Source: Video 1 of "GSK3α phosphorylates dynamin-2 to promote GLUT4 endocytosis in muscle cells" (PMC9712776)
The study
The authors examine how the membrane-fission enzyme dynamin-2 (Dyn2) and its binding partner Bin1, a membrane-curving protein with an N-BAR and an SH3 domain, work together in muscle cells. They use purified proteins, cultured muscle cells and mice.

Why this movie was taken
It compares normal Bin1 with two forms linked to centronuclear myopathy, Q434X and K436X, whose premature stop codons truncate the SH3 domain. Live mouse C2C12 myoblasts were cotransfected with wild-type Dyn2-mCherry (magenta) and Bin1-GFP (green). Bin1-GFP expressed in these cells induces and marks tubules of the plasma membrane. Three panels, one cell each: left, wild-type Bin1; middle, Bin1-Q434X; right, Bin1-K436X. Spinning-disc confocal microscopy, one image every 5 s; the printed clocks run from 0 to about 5 min. Playback is 30 frames per second. Scale bars 10 µm.

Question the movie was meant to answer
How do the Bin1-GFP-labelled membrane structures look and behave over time when Dyn2 is also expressed, and does this differ between wild-type and mutant Bin1?

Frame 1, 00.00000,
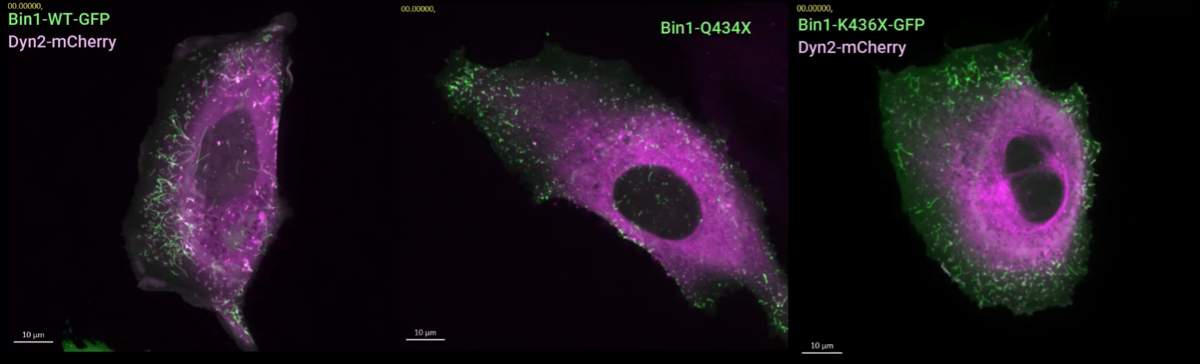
In these myoblasts Bin1 bends the plasma membrane into narrow tubes, and Dyn2 is the enzyme that can cut them. From other work, Bin1's N-BAR dimers bind phosphoinositide-rich membrane and impose curvature, an activity linked to T-tubule formation in muscle. Its SH3 domain binds Dyn2's proline-rich tail; Dyn2 assembles into helical collars around tubules and severs them using GTP. The mutants keep the N-BAR domain but have a truncated SH3, so the movie asks whether they still make tubules and how those tubules fare with Dyn2 present.

At time zero all three Bin1 forms have already shaped membrane. The wild-type cell carries a dense crop of short rods and threads, many pale where Bin1 and Dyn2 coincide, with Dyn2 also in discrete spots and rods. Q434X sits mostly in dots and short rods, and K436X in dots plus some longer, bent peripheral tubules with little visible Dyn2. In both mutant cells most Dyn2 is diffuse in cytoplasm and excluded from nuclei, which fits weaker recruitment, yet some pale puncta suggest that association isn't entirely lost. With one cell each, expression differences could contribute, and a still image cannot show whether Dyn2 is cutting.

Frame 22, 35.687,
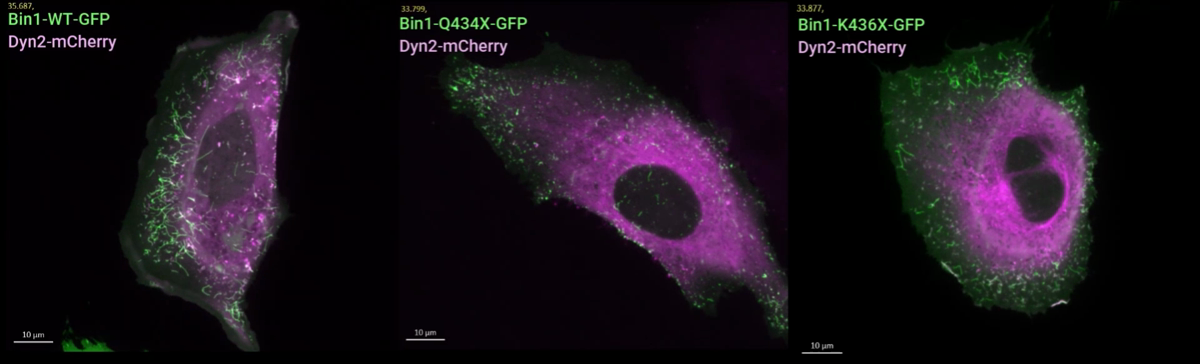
Wild-type Bin1 extends a tubule while the surrounding membrane turns over. Over the wild-type nucleus, a thread anchored at the nuclear border lengthens by about 1 µm in 35 s (roughly 0.03 µm/s), its tip advancing toward a compact Dyn2 spot that stays fixed beyond it. Elsewhere in this cell short rods and threads change shape and position but stay dense. The loss of individual rods could reflect fission, retraction or movement out of the focal plane; I see no clear cut. The cell's lower flank also spreads outward by about 1.5 µm, probably by actin-driven protrusion.

Q434X still forms dots and short rods, and several rods hold their place for most of the interval, so the truncated protein retains membrane binding. One large Dyn2 spot carries Bin1 from the start; from about 19 s its Dyn2 falls by roughly a third while Bin1 remains as a small curl beside it. Dyn2 may be leaving a structure that keeps its Bin1.

In the K436X cell, a curved structure carrying both signals brightens at the lower margin from about 14 s. It may be a folding edge ruffle, so overlap there need not mean Dyn2 recruitment. Most Dyn2 remains diffuse in both mutants.

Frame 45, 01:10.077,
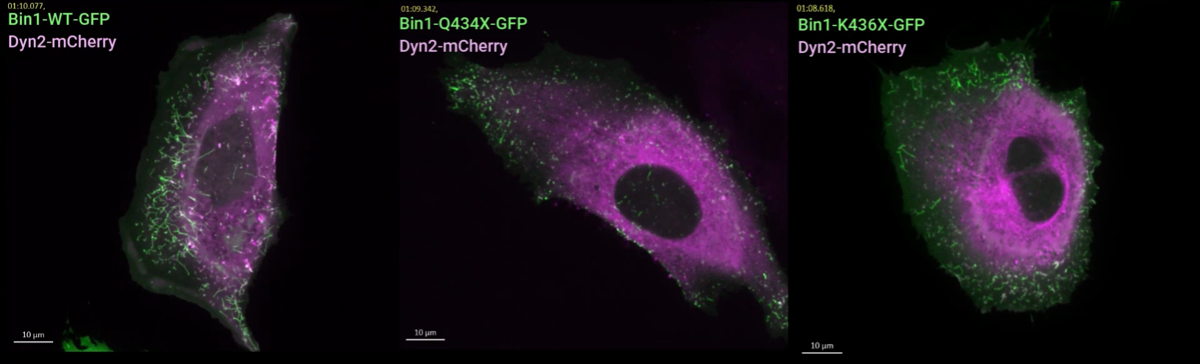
Wild-type Bin1 keeps a branched tubule network in place for the whole 35 s, even where Dyn2 is concentrated on it. Threads and their junctions beside the nucleus remain recognisable while their outer branches bend and shift. Dyn2 overlaps mostly with the network's inner parts, next to the thick cell body, and less with the outer branches, although cytoplasmic Dyn2 there adds to the apparent overlap. Binding therefore does not mean immediate cutting; Bin1 may restrain the enzyme, since it suppresses Dyn2's GTPase activity and self-assembly in vitro (PMC7949082). The thread across the nuclear outline grows by another half micrometre or so toward the fixed Dyn2 spot, then slows, still short of it. A neighbouring thread along the nuclear border fades without a visible break.

Q434X remains in scattered dots and short rods, with no comparable network. Its large mixed spot loses most of its remaining Dyn2 by about 1:00, and its Bin1 fades later, so Dyn2 leaves first. In the K436X cell, the curved structure at the lower margin peaks near 40 s and is gone by about 1:04, which favours a transient ruffle. Dyn2 stays largely diffuse in both mutants.

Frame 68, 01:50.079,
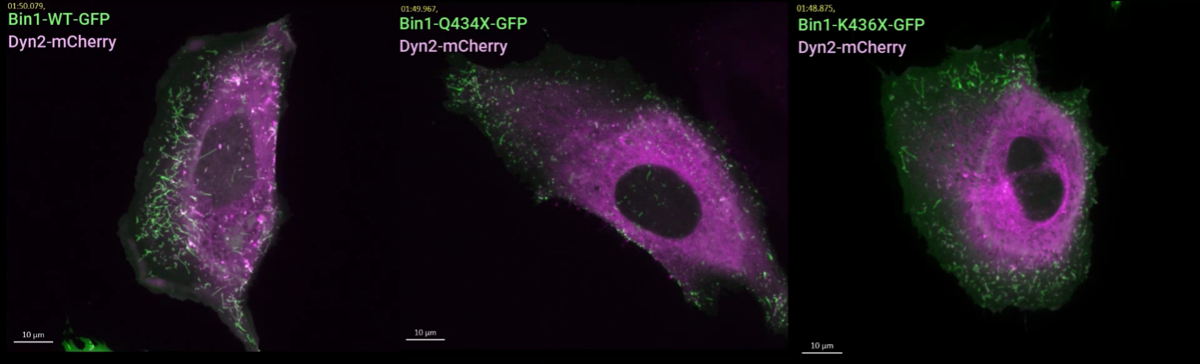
Wild-type Bin1 holds its tubule network for another 40 s with Dyn2 still on it, which strengthens the view that these tubes are stable and that Dyn2's presence alone does not lead to prompt cutting. The trunks and junctions beside the nucleus stay put, while their thin outer branches sway and change length. The thread across the nuclear outline is still creeping forward, by about 0.4 µm, and its tip now lies roughly 1 µm from the compact Dyn2 spot. Its pace has dropped to about 0.01 µm/s, within the slow range reported for Bin1 tubules carrying Dyn2 in these cells; Bin1 alone gives about 0.04 µm/s (PMC7949082). The Dyn2 spot has not moved, so it is a separate structure in the thread's path rather than a cap on its tip. In other cells, Dyn2 recruitment at endocytic pits usually peaks and ends in fission within tens of seconds, so this lasting spot is probably a stalled or inactive assembly. Cuts that reseal within 5 s would be missed.

The mutants do not build a comparable network. Q434X remains in dots and short rods, and K436X keeps dots with bent peripheral tubules, while most Dyn2 stays cytoplasmic, consistent with weak SH3-dependent recruitment.

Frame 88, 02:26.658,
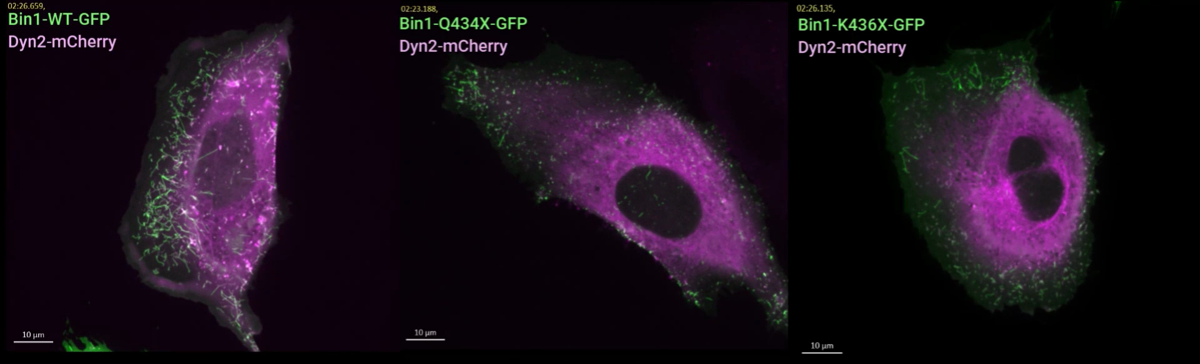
The wild-type thread across the nuclear outline reaches the compact Dyn2 spot it has been growing toward. The gap between them fills with Bin1 signal by about 2:10, and the thread then stays joined or closely apposed to the spot without being severed. Whether the two membranes connect or merely overlap cannot be told. Below it, a shorter Bin1 rod near the lower end of the nuclear outline buckles near its tip from about 2:05, as a flexible tube would. The wild-type cell retains its Dyn2-overlapped network, while its lower edge remodels into a curved, probably ruffling, margin.

Truncated Bin1 can keep a tubule in place without visible Dyn2. In the K436X cell, a bent, forked tubule near the outer margin holds its shape for the full 36 s, while the smaller dots and rods around it change. The N-BAR domain is therefore probably enough to hold some tubes.

In the same cell, a few compact Dyn2 spots beside the perinuclear pool lose their sharpness by about 2:04, with small ring-like outlines nearby. These may be endosomes or macropinosomes; they are not clearly on Bin1 tubules. Q434X stays in dots and short rods. Again, no clear tubule cut is visible.

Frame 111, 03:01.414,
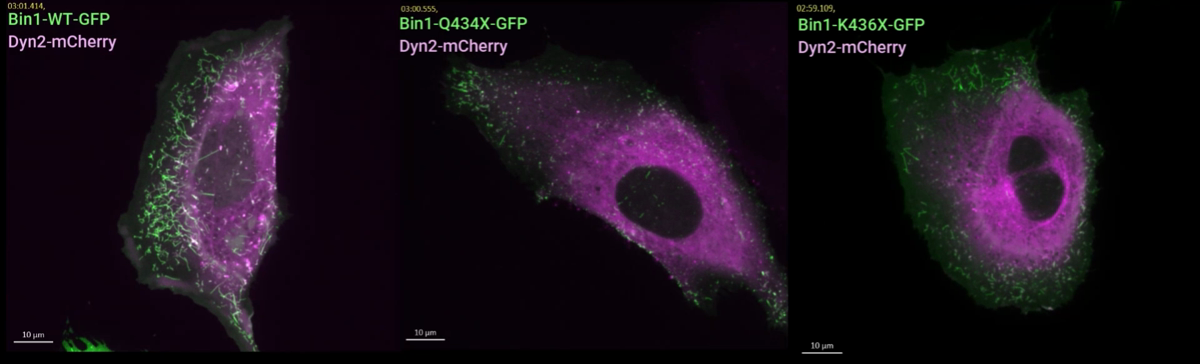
Wild-type Bin1 keeps its tubes intact for another 35 s, and one buckled tube springs straight. Near the lower end of the nuclear outline, the bent rod straightens by about 2:35, then holds to 3:01. Its Bin1 signal, judged against neighbouring tubules, rises only slightly and then settles back, so the main change is in shape, probably as tension or the tube's own stiffness pulls out the bend. It shows no obvious Dyn2 spot.

The longer thread above it now meets the compact Dyn2 spot, and Bin1 becomes nearly continuous up to it, without visible shortening or separation. The thread grew up to a spot already in place, so the spot probably marks a separate membrane structure or an anchored Dyn2 assembly rather than a collar formed on this tube. Without a GTPase readout, its activity remains unknown. The branched network keeps its Dyn2 overlap while its outer branches continue to rearrange.

Neither mutant visibly changes its pattern: Q434X stays in dots and short rods, K436X in dots and bent peripheral tubules, with Dyn2 mostly diffuse.

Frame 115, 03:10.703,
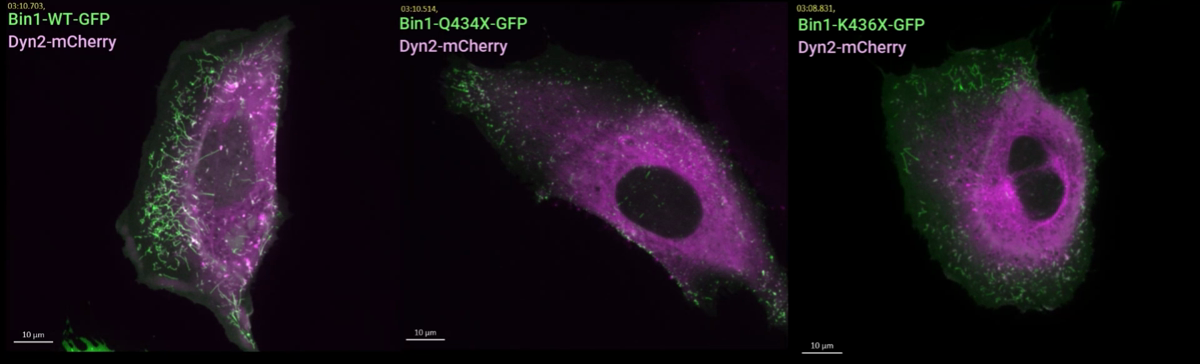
The wild-type tubule system shows no resolvable change over these 9 s, about two imaging intervals, and at this timescale Bin1 tubes behave as stable structures. The thread across the nuclear outline keeps its length and its compact Dyn2 spot, the straight rod near the lower end of the nucleus holds its position and Bin1 signal, and the branched trunks beside the thick cell body remain connected. Only small dots and outer branches shift slightly, as expected for flexible tubes anchored at their bases.

This extends the earlier reading without adding a new test of it: Dyn2 can sit beside or on Bin1 membrane without a visible cut. Cuts that reseal between images, or below optical resolution, remain possible.

Q434X keeps its dots and short rods and K436X its dots and peripheral tubules, with most Dyn2 still diffuse in both cells. In the wild-type cell, Dyn2 brightness drops by about a quarter in the 3:06 image and recovers in the next, over the whole cell at once; that is a display or exposure step, not Dyn2 leaving and returning.

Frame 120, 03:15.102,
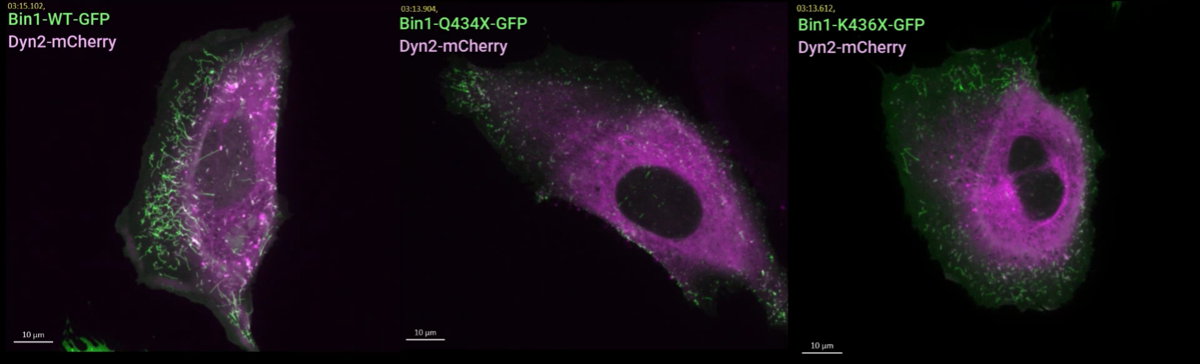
Over this single imaging step, truncated Q434X keeps its short tubules in place. The most informative ones cross the nuclear outline, on membrane above or below the nucleus, where little cytoplasmic Dyn2 clouds the view. Two short rods there, near the upper and lower-left edges of the nucleus, hold their position, length and angle, and neither carries a visible Dyn2 spot. This extends to Q434X what the forked K436X tubule suggested: the N-BAR domain can probably hold a short tube without detectable Dyn2. By contrast, the pale puncta over the thick cytoplasm are harder to read, because diffuse Dyn2 there can mimic overlap.

A small ring-like Dyn2 structure above the nucleus changes shape slightly and could be an endosome, with no clear link to Bin1 rods. Wild-type Bin1 keeps its branched network and K436X its peripheral tubules; no cut is visible, though 4 s adds little to that conclusion.

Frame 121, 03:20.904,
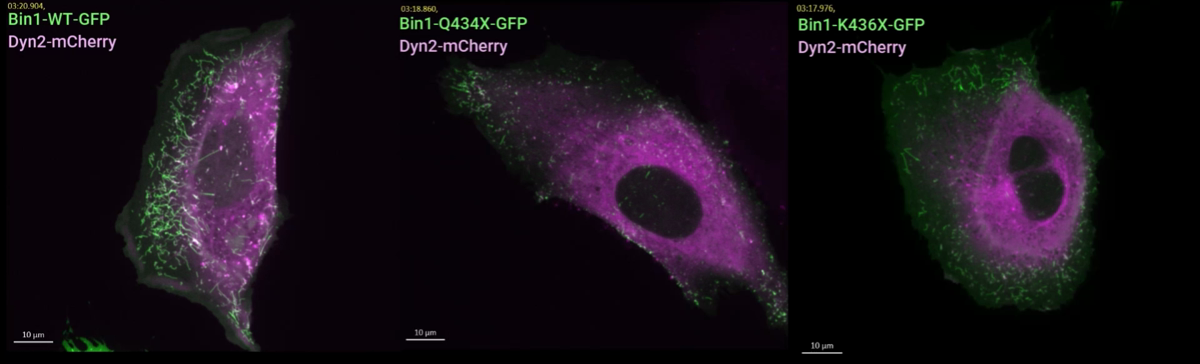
The K436X cell holds its Dyn2 in place over this single imaging step. Several compact Dyn2 spots beside the nuclear lobes and out toward the thin cytoplasm keep their positions, and one of them dims. Spots this still are probably attached to membrane or cytoskeleton, and most show no obvious Bin1 rod, so they may be endocytic sites or endosomes that recruit Dyn2 independently of Bin1. The brighter Dyn2 pool by the cleft between the lobes also persists. In other cells Dyn2 associates with Golgi and centrosomal regions, though thicker cytoplasm there could also explain it.

A pale spot carrying both signals near the lower cytoplasmic border also stays put, so some residual K436X–Dyn2 association remains possible, but chance overlap is not excluded. The tiny Bin1 dots across the nuclear outline show little Dyn2.

The wild-type network and Q434X short rods show no resolvable change or cut.

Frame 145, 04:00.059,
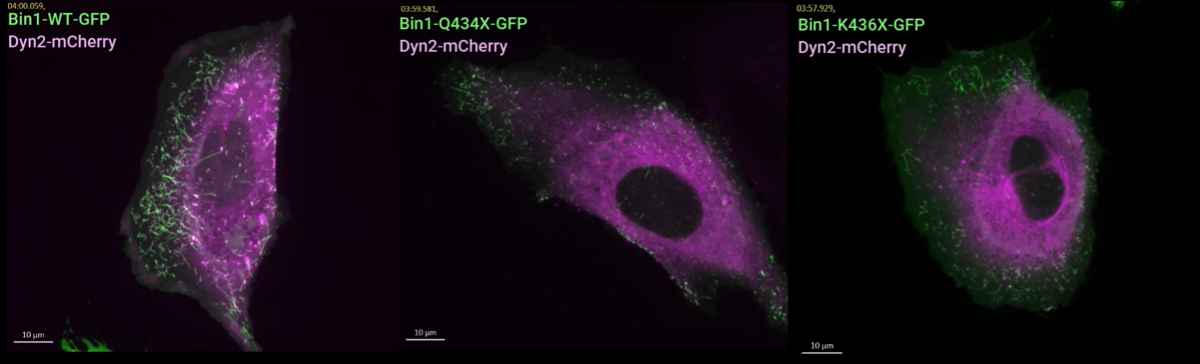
Wild-type Bin1 keeps its inner trunks anchored while the outer tubules rearrange over these 39 s, so the network looks flexible without being dismantled. In the thin flank, a crowded patch of threads opens into angular loops by about 3:40, holds that layout for roughly 10 s, then becomes more curved and ring-like by 4:00. Free ends probably swing and cross, perhaps pulled by actin as the neighbouring margin ruffles and indents; true branching or fusion cannot be told from overlap, and fission of individual outer threads is not excluded.

Closer to the cell body, Dyn2-overlapped segments persist, and the thread across the nuclear outline keeps its Dyn2 spot. The most mobile region is therefore the one with least visible Dyn2, which argues against Dyn2 being the main driver of this remodelling.

K436X still holds its forked peripheral tubule and Q434X its scattered dots and short rods, with Dyn2 mostly diffuse in both.

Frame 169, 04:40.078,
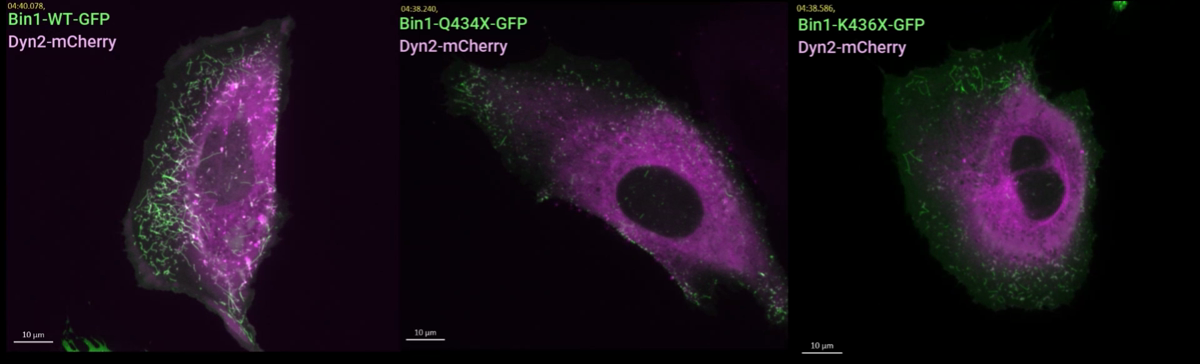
Wild-type Bin1 keeps tubes at the cell's thick side as well as in its thin flank, and Dyn2-rich segments there survive the full 40 s. A slanting tubule near the straight margin carries Dyn2 along it yet keeps its place and angle, as does a thin thread bridging the nuclear border and that margin. This is firmer evidence than the nuclear thread, whose Dyn2 spot sits only at one end; that thread bows into a gentle arc but stays attached.

The rod near the lower end of the nucleus buckles, carries a short side spur for parts of 4:06 to 4:34, and ends as a smooth arc. Its Bin1 signal falls by about half relative to neighbouring tubules, so Bin1 may be unloading or the tube tilting out of focus; bleaching alone would not single it out. Outer threads keep rearranging into curved, mesh-like patches.

In K436X, the two arms of the forked peripheral tubule draw apart, stretching the thin link between them from about 1.2 to 1.5 µm, with no Dyn2 spot on it. A new compact Dyn2 spot appears at the thick lateral border at about 4:25. Q434X keeps its dots and short rods, and Dyn2 remains mostly diffuse in both mutants.

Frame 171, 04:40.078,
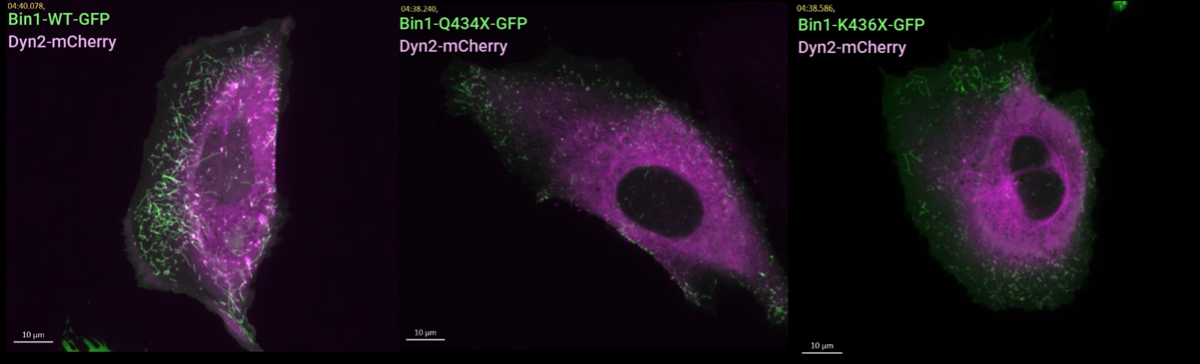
No biological time passes here: all three clocks stand still and every structure is unchanged, so this adds no evidence of stability or of missing cuts.

The held image does show where each Bin1 form stands at 4:40. Wild-type Bin1 still holds branched tubes with Dyn2 along many inner segments, and long threads run nearly parallel into the narrow tail, probably aligned by cell shape or tension. Q434X sits in dots and short rods. K436X has those plus several bent tubules; the small forked one near the outer margin is still joined, but only by a thin, dim link between its two arms. Dyn2 is mostly diffuse in both mutants, which fits weakened SH3-dependent recruitment, but one cell per form cannot exclude expression differences.

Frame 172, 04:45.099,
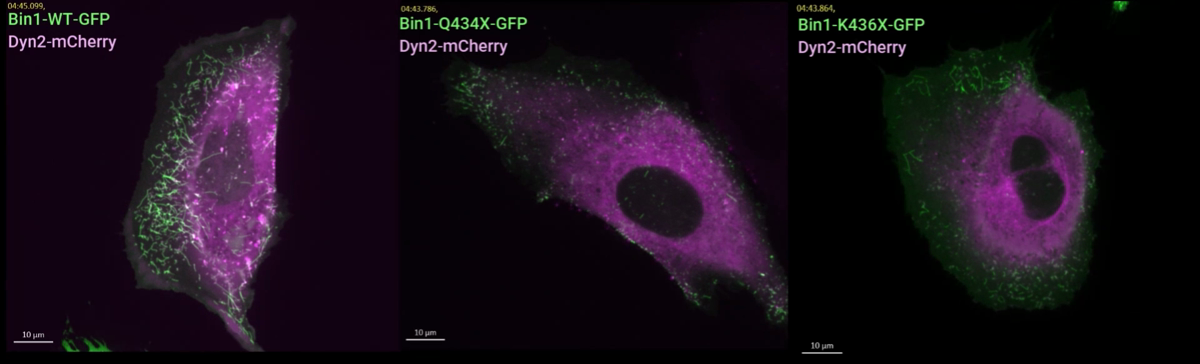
The K436X cell keeps its forked peripheral tubule joined through this imaging step, though only just. A thin, dim link about 1.5 µm long still bridges the two arms, with no Dyn2 spot on it; a tube drawn this thin is probably under tension as the arms move apart. Smaller Bin1 structures are more mobile: many short rods and dots below the cell body change position or orientation within 5 s, as small, loosely anchored tubules or vesicles might.

Beside the nuclear cleft, a short pale rod gives way to a compact dot within the dense Dyn2 pool. It may have shortened, tilted upright or been replaced by another structure, so I would not call it fission. Dyn2 brightness falls by about 12% across this cell in the single image, probably an exposure step; one Dyn2 spot in the thinner cytoplasm dims by more than that, while another at the opposite cell edge holds its brightness. Neither sits on an obvious Bin1 tubule.

The wild-type network and Q434X short rods show no resolvable change.

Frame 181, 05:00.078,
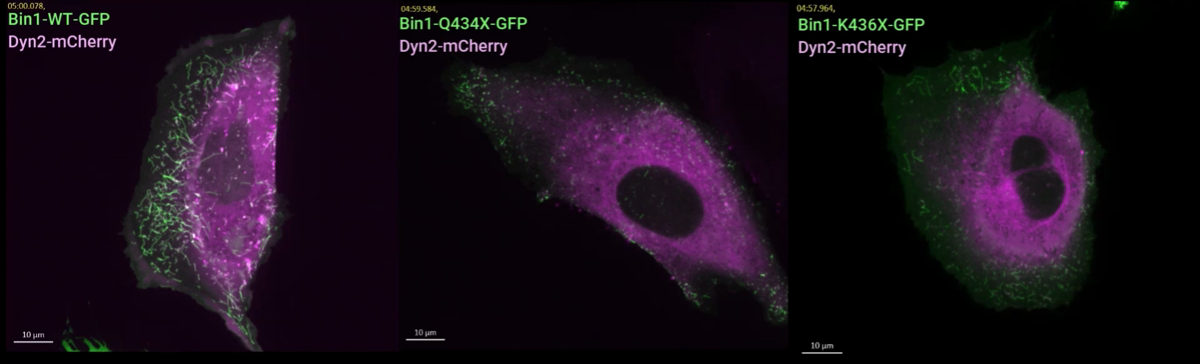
A K436X tubule comes apart, the clearest separation in this movie, and it does so without visible Dyn2. Between about 4:44 and 4:48 on that cell's clock, the thin link joining the arms of the forked peripheral tubule vanishes; the freed end of one arm curls into a hook and draws back by about 0.3 µm over the next 10 s. The link had been stretching, so tension may have snapped a thinned tube. Fission by Dyn2 below detection, or two touching tubules unhooking, would look similar.

Elsewhere in this cell a compact Dyn2 spot stays fixed at the thick lateral border while a similar spot in the opposite thin cytoplasm fades by the end. Dyn2 sites therefore differ in lifetime within one cell, and neither sits on an obvious Bin1 tubule. A continuous strip of Dyn2-containing cytoplasm separates the nuclear "lobes", so this cell may have two nuclei. Other Bin1-K436X tubules near the upper margin keep their shape.

Wild-type Bin1 keeps its Dyn2-overlapped inner segments as the outer threads rearrange, with no cut resolved there, and Q434X stays in dots and short rods.

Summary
Bin1's N-BAR domain bends plasma membrane into tubules. From other work, its SH3 domain recruits Dyn2, which assembles on tubules and cuts them using GTP, although Bin1 can also suppress Dyn2's GTPase activity (PMC7949082). All three Bin1 forms had already shaped membrane at time zero.

The wild-type cell kept a dense branched network. A thread over its nucleus grew about 3 µm, at 0.03 µm/s at first and then more slowly, until it met a fixed Dyn2 spot at about 2:10; it stayed joined to or against that spot to 5:00. A nearby rod buckled, straightened, then arched and lost about half its Bin1 after 3:50. From about 3:40 outer tubules curved into mesh-like patches, while inner tubules overlapping Dyn2 stayed comparatively anchored.

Q434X stayed in dots and short rods. K436X had dots, rods and bent peripheral tubules. One forked K436X tubule lasted from 0:00 without visible Dyn2, stretched after 4:00, and came apart between about 4:44 and 4:48. Both signals dimmed smoothly in the mutant cells, as bleaching would. I resolved no clear cut in the wild-type or Q434X cell.

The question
The movie answers partly. Wild-type Bin1 forms a dense, long-lived network, with Dyn2 along many inner tubules and flexible outer tubules that rearrange. The mutants form sparser, mostly shorter structures with Dyn2 largely diffuse. That fits published C2C12 work, in which both truncations make fewer long tubules and bind Dyn2 less well (PMC7949082).

The Dyn2 difference is less clean than it looks. Peripheral tubules show little Dyn2 in all three cells, and over thick, Dyn2-rich cytoplasm many mutant puncta carry a local Dyn2 rise similar to wild type's, so residual association or overlap in thick regions cannot be excluded. The movie also does not show that Dyn2 recruitment makes wild-type tubules break: the one clear separation was in K436X, without visible Dyn2. With one cell per form, expression, cell thickness and focal plane may differ. Five-second sampling cannot exclude brief or unresolved fission, and no cell lacks Dyn2-mCherry for comparison.

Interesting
In the wild-type cell, tubule patterns persist longer where Dyn2 is brighter; the mutant cells show no such trend. Dyn2 might stabilise inner tubules, as reported for Bin1 tubules in these cells (PMC7949082), or the thin flank might simply have more actin-driven motion. Confidence is moderate for the pattern and low for the cause. Tracking tubules after Dyn2 depletion or actin inhibition, in cells of matched thickness, would test this.

The wild-type thread grows up to a Dyn2 spot that was in place from the start and then neither passes it visibly nor is severed. The spot may be a stalled assembly on another membrane, or a barrier or docking site. Confidence is high for the growth and low for the spot's nature. Faster super-resolution imaging with a GTPase-defective Dyn2 or acute dynamin inhibition could distinguish these.

The K436X link stretches from about 1.2 to 1.5 µm before it disappears, and the free end recoils. Tension may break a Bin1 tube without much Dyn2, though undetected endogenous Dyn2 or unhooking of two touching tubes remains possible. Confidence is high for the separation and low for its cause. Repeating it in Dyn2-depleted cells, with many expression-matched cells per form, would decide. K436X's longer tubules compared with Q434X are probably cell-to-cell variation, since published counts of long tubules are nearly equal for the two (PMC7949082).

